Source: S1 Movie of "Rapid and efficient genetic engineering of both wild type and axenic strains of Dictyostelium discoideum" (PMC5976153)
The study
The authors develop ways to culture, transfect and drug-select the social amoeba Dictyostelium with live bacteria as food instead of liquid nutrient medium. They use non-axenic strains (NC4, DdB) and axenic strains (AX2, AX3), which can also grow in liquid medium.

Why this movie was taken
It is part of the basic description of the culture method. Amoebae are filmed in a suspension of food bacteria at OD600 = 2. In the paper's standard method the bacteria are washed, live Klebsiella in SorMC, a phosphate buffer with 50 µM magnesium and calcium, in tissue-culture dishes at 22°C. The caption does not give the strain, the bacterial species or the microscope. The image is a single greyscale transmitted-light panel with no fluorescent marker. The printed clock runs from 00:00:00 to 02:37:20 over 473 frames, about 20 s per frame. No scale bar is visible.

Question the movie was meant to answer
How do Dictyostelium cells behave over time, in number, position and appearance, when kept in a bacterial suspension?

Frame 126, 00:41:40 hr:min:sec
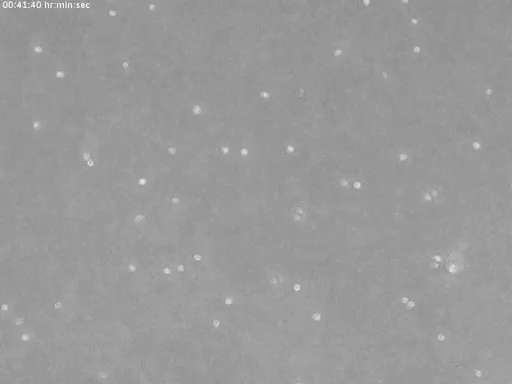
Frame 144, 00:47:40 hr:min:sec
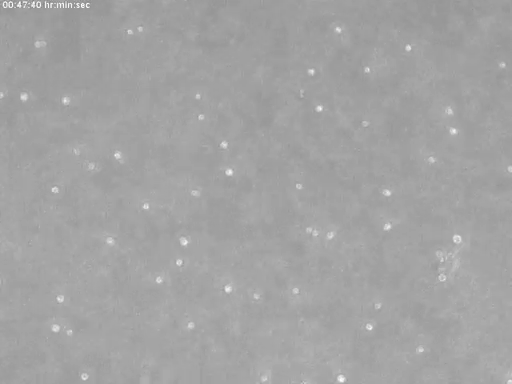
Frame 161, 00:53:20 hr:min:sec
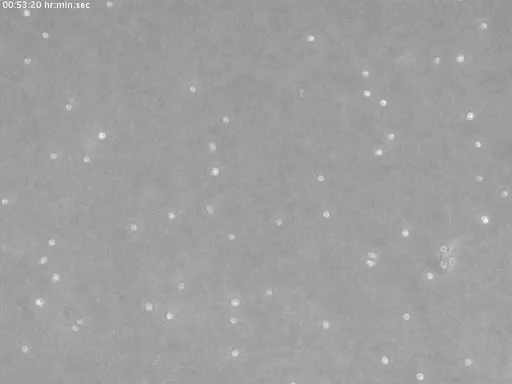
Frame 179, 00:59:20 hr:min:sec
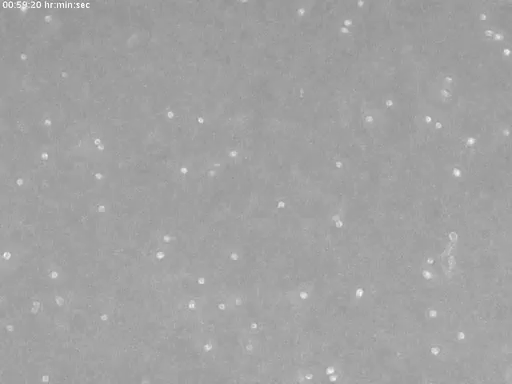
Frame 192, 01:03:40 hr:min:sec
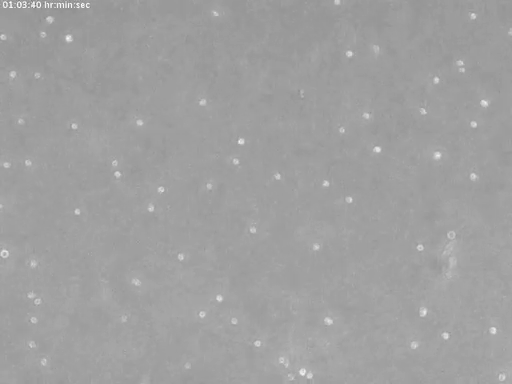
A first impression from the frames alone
A burst of divisions followed by a lull. The notes count about ten convincing divisions at 00:40-01:00 and none in the next thirteen minutes, in a population of 55-70. A steady cycle of about four hours predicts roughly three, then two or three. The dividing cells are spread across the field, so a local patch or one family does not explain it. Shared handling, settling or return to food may have aligned part of the population (inference). Uneven detection could exaggerate the contrast.

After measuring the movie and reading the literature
An apparent division burst that chance can explain
Ten of the 30 divisions seen in one field fell within 18 minutes and none in the next 14, but runs like this arise often enough when amoebae divide at random with a four-hour doubling time, so shared timing is not shown.

The first reader counted well. With times hidden, I scored split candidates found by tracking and accepted 30 divisions in this one field. A dividing amoeba here stops, becomes bright and round, lengthens, and becomes two smaller cells that crawl apart. A second search, for stationary cells, recovered all 30 and added only a cell dividing in the last frame. A more permissive third search hit 29 and found nothing new. Ten of the 30 fall between 00:40 and 00:58, none in the next 14 minutes.

Cell numbers agree: 24 divisions against a rise of 23 cells in view. The rate, 0.173 per cell per hour, means a doubling time of 4.0 h, matching the paper's 'just under 4 hours'. Lost cells, changed movement or repeated frames do not explain the lull.

The meaning given to it is not supported. The test that would decide, several fields filmed from a known plating time, cannot be run here, because the other two movies hold too few cells. Within this film the window was picked because it looked unusual. Treated as chosen in advance, the burst is improbable (p = 0.0008). When all windows compete, it is not: p = 0.30 for a burst of any width and 0.19 for a burst followed by a lull. Simulated asynchronous lineages, with or without correlated sisters, give 0.19-0.21 for the latter. A gap as long as this lull appears in 83% of random runs, and a longer one, 20 minutes, comes later in the film.

Some results lean the other way. Several corrected values are near 0.1. Burst divisions lie somewhat closer together than random cells (p = 0.026 uncorrected), although other spatial tests show nothing. And the test is weak: it detects half of the divisions being packed together 92% of the time, but a quarter only 41%. Cells sinking into focus early suggest recent plating, so slight alignment by handling is possible. That cause is untested.

Published work fits the ordinary reading: cycles of 3.87 +/- 1.15 h on live bacteria (PMC8253765), and variation that desynchronises Dictyostelium populations (PMC6251973). Even deliberate cold treatment synchronises incompletely (PMC3386910).

Conclusion: a real count, correctly seen in one field, with no demonstrated departure from random, unsynchronised division.

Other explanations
1. Partial synchrony from shared handling, settling or return to food: about 18%. For: 12 candidates were cells sinking into focus, all in frames 7-62, which suggests recent plating; the burst comes 40-58 min into the film. Against: corrected p of 0.1-0.3; no slow early phase (6 seen, 5.6 expected in frames 9-120); published cycle variation on live bacteria (PMC8253765) would blur an old cohort within about one cycle (inference). A brief mitotic delay released together is not excluded. Untested: plating time and handling are not stated for this movie.
2. Missed or false divisions: under 5%. Three detectors agree and the cell count closes, with the caveats given.
3. Neighbouring or related cells dividing together: about 5%. Burst divisions lie closer together than random cells (mean 173 against 233 px, p = 0.026 uncorrected), which counts against the first reader's 'spread across the field'. But nearest-neighbour p = 0.13 and Knox tests p = 0.09-0.93. Families were not traced.
4. Focus or brightness change hiding divisions in the lull: under 5%.

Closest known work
Nearest: PMC8253765 (opened): AX cells on live E. coli under agar, cycle 3.87 +/- 1.15 h, n = 147. Same: growth on bacteria and the same rate. Differs: single lineages, no population bursts.
PMC6251973 (opened): variable cycle length desynchronises populations within about five divisions; cold-shocked cells mostly divide 2-3 h after release, with a less synchronous second round. Same: division timing in populations. Differs: 8.3 h cycle.
PMC3386910 (opened): 16 h at 9.5 C then warming gives incomplete synchrony. Same: shared treatment aligns divisions. Differs: deliberate cold block.
Left as new: nothing established; only an unproven hint of weak alignment after plating.

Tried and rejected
A first any-width burst scan (p = 1.0) used unsorted simulated times and is invalid; corrected in a check. The rise in cell number over the first minutes was rejected as growth because cells were still sinking into focus. Edge and debris tracks, a fixed mark on the plate, crossing cells and pairs arriving together were rejected as divisions. S2 and S3 were rejected as replicates.

